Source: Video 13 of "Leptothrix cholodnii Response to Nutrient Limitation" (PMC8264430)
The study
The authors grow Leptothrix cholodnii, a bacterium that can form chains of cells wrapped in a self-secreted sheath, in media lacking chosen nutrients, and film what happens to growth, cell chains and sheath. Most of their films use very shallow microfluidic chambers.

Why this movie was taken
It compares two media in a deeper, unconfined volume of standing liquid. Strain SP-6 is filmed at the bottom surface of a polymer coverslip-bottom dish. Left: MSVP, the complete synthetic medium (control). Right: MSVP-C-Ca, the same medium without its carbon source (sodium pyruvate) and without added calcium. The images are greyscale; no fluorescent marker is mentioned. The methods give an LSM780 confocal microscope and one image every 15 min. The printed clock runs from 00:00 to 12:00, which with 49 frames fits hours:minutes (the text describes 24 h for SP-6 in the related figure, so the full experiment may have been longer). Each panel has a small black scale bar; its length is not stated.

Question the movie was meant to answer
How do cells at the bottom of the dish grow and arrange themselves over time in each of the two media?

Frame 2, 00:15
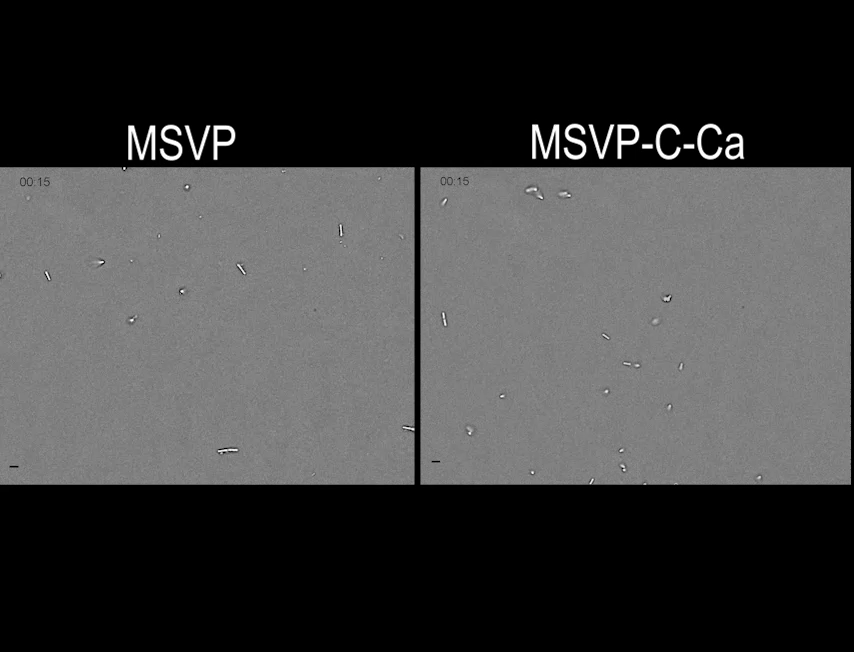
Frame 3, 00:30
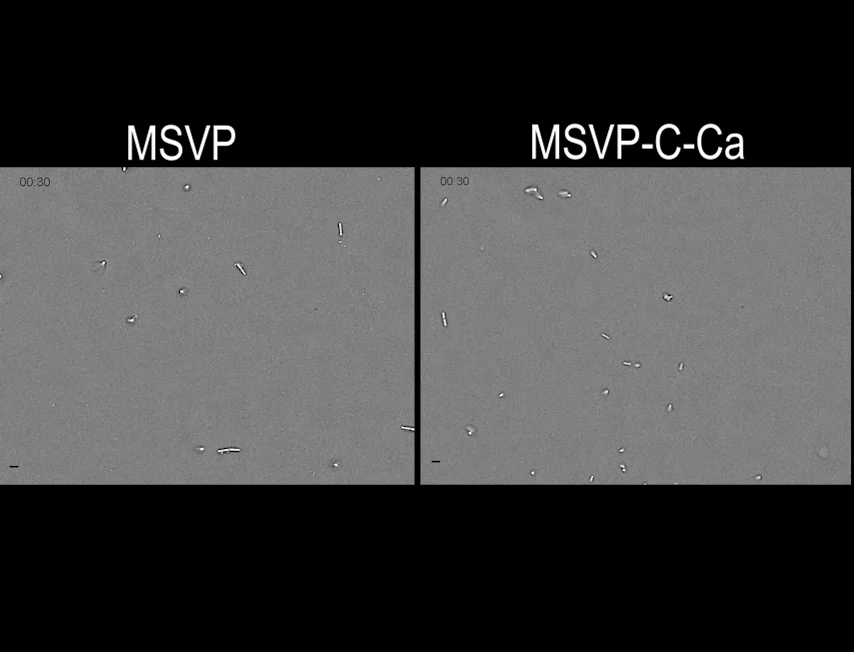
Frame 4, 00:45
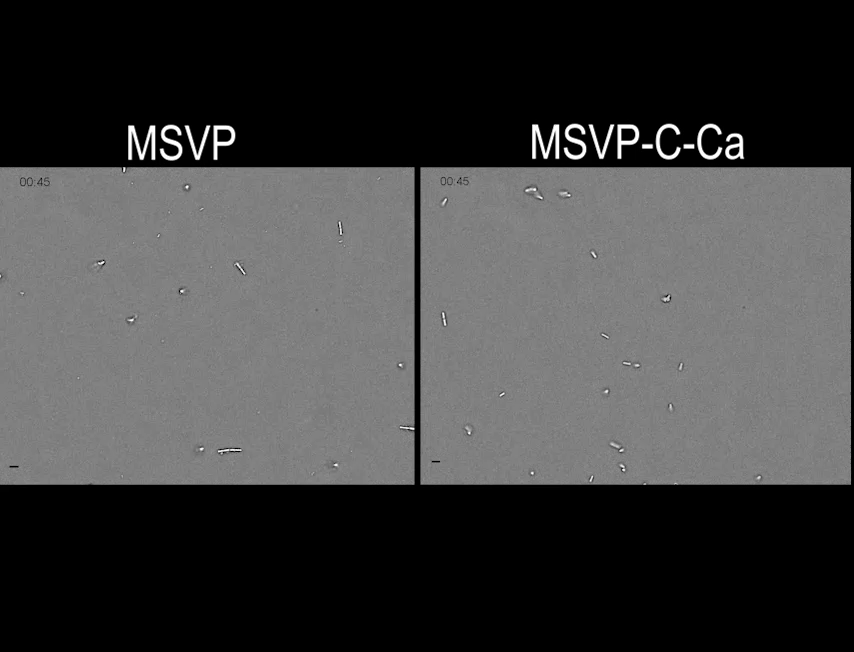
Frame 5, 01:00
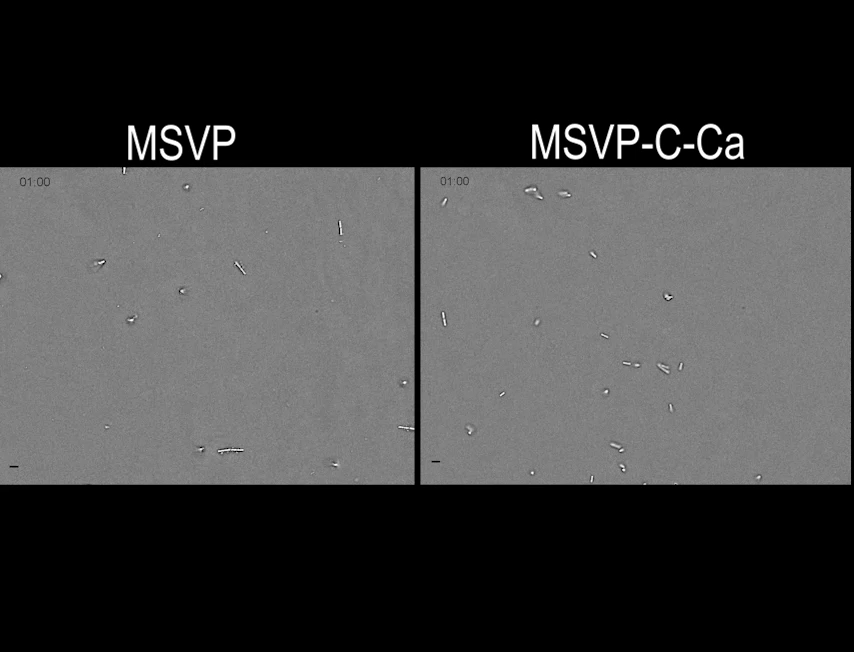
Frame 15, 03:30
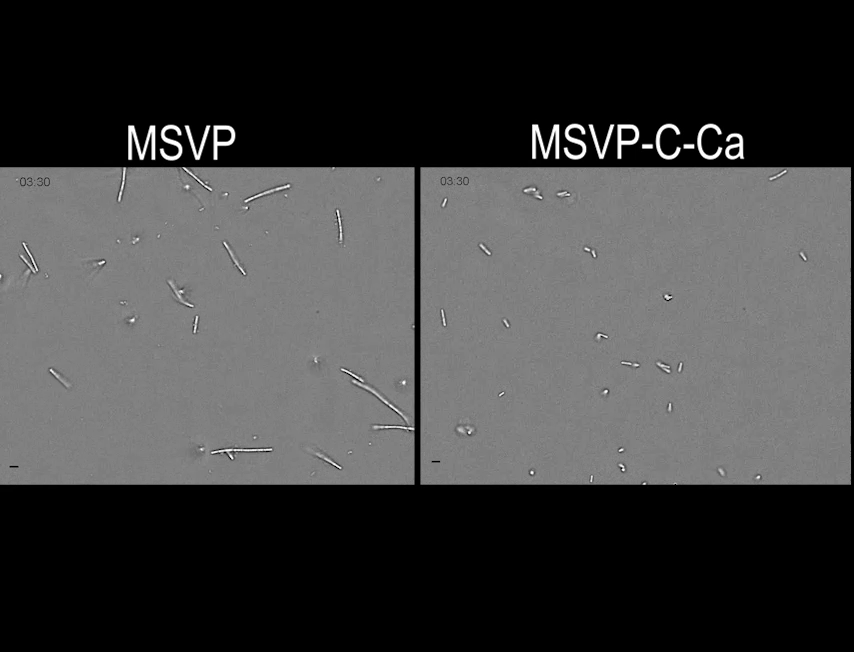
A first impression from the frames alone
A chain held at the floor by one pole for more than 6 h starts to push that pole outward, just after another chain reaches it. Seen: the bright compact end barely moves from 00:15 to 06:45, while its blurred tail lengthens and leans over. From about 07:00 the same end slides steadily outward, by more than the length of a newly landed short rod by 09:30, and a growing stretch comes into focus behind it. A chain descending from the top edge reaches this end at about 06:00-06:30, just before it starts to move. Inference: an upright, pole-anchored chain grew mainly into the liquid, then lost its basal hold and became a chain growing at both ends. Either contact or torque from the leaning chain may have broken the hold, or the hold may have passed to cells along the chain. The notes treat held ends as fixed and do not describe this change of anchoring.

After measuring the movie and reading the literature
Anchored end of a bacterial chain lets go
One growing chain of sheathed bacteria stayed fixed to the dish by one end for about six and a half hours and then that end began pushing outward; of 14 held ends examined in four of the paper's films 3 did this, and no single trigger fits all three.

The cause of this event cannot be tested in the film: images are 15 minutes apart, there is no depth series, and nothing labels the adhesive. What can be tested is whether a held end really lets go, and how often.

Leptothrix cholodnii chains here commonly grow with one end held and the other free; Figure 1A marks held ends as fixed points. In the deep dish, one chain lands at 00:15 and leans into the liquid with only its base in focus. From frame 3 to 28 the base's edge stays within 1.5 px. It then moves about 33 px by frame 42, and a cross-band behind the tip moves too. Other floor-held bodies hold still, apart from one that is ambiguous because a chain overran it. So the observation is real, in 1 of 6 held bodies.

The proposed trigger is weak. A neighbour arrives at frames 25-28, but the base does not move while they touch. The first clear step falls in the same interval in which the chain's raised tail drops into near-focus. That suggested tipping as the cause, but a second raised chain drops in the same interval and keeps its base. One of two is no proof, and a shared disturbance, or release first and tipping second, remains possible.

Three shallow-chamber films help. In Video 1 an end held about nine hours moves as the chain's other end strikes a neighbour. In Video 3 an end held almost four hours moves with no collision visible, and the opposite end slows, so growth is shared differently between the ends. In Video 2 none of five held ends moves, including one whose free tip was on the wall for about three hours. In all, 3 of 14 held ends were released. Contact is not required, and obstruction is not enough.

The narrow conclusion is that in these three chains the hold at the pole was finite, and ordinary growth then pushed the former base out. That the hold moved to material roughly 20 px along the chain is inferred from the tip's curve and depends on the assumed growth rate.

The parts of the source paper I read do not describe this, and Figure 5 shows only end images. Its Methods mention 'reversal' after wall collisions, citing a 2020 paper I could not open. Rupture of polar adhesion by growth is known in E. coli and Pseudomonas. I class this as a new case of a known kind. What remains new is the deep-dish case and one collision-free hand-over, each resting on one chain.

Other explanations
1. Descending neighbour broke the hold. For: arrives 2-3 frames earlier. Against: base still fixed while touched (frames 26-28); in Video 3 release begins at frames 48-50 with a visible gap to the approaching chain, which reaches it only around frame 59. Contact is therefore not necessary in general. 0.2 for chain A.
2. Hold fails or shifts by itself with growth or sheath age. For: Video 3, no collision seen. Against: coincidences in the main movie and Video 1. 0.35. Flow or pressure from the nearby inlet is not excluded in Video 3.
3. Release first, tail drop as its consequence; or one disturbance that lowered both raised chains and also freed A. Both chains dropping together fits the latter. Cannot be separated; compatible with 1, 2 or load.
4. Another chain landed on the body. Position, direction and bright end are continuous across frames 28-29. 0.05.
5. Drift or refocus. Four other bodies steady to within about 0.5 px, background sharpness unchanged, motion lasts 13 frames. 0.02.
6. Distal obstruction is sufficient. Rejected: in Video 2 a tip is on the wall by about frame 80 and its held end stays at x 781-783 to frame 120.

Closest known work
Nearest opened: PMC8264430, same organism, one phrase on 'reversal' after wall collision, citing Kunoh et al. 2020. Same: growth direction can switch. Left as new: a case in the deep dish, and a case (Video 3, n=1) with no collision seen. Kunoh et al. 2020 was searched for and not found in the open collection, so it is unread and may already show this.
PMC5856753 (opened): polar old-pole adhesion in E. coli and P. aeruginosa, ruptured by growth, cells re-attach. Same principle; differs in having separate cells and no sheath.
PMC5037351 (opened): Leptothrix OUMS1 filaments fragment at tips and re-aggregate; not release of a base.
PMC6274349 (not opened, abstract only): adhesion variability of filamentous E. coli in channels.

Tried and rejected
Against my first reading: tail drop as sufficient trigger (chain C dropped at the same time, base stayed); distal obstruction as sufficient (Video 2). Against the first reader: neighbour contact as necessary (Video 3).
Measurement failures: the first edge detector stuck at the chain crossing and showed no movement after frame 29, replaced by the maximum-over-width profile. Video 1 drift correction returned zeros from a static corner, so its +/-5 px wobble stays uncorrected. Video 3 left-end values from frame 74 are contaminated by the neighbour and not used. The mid-chain still point was not tracked on a cell.

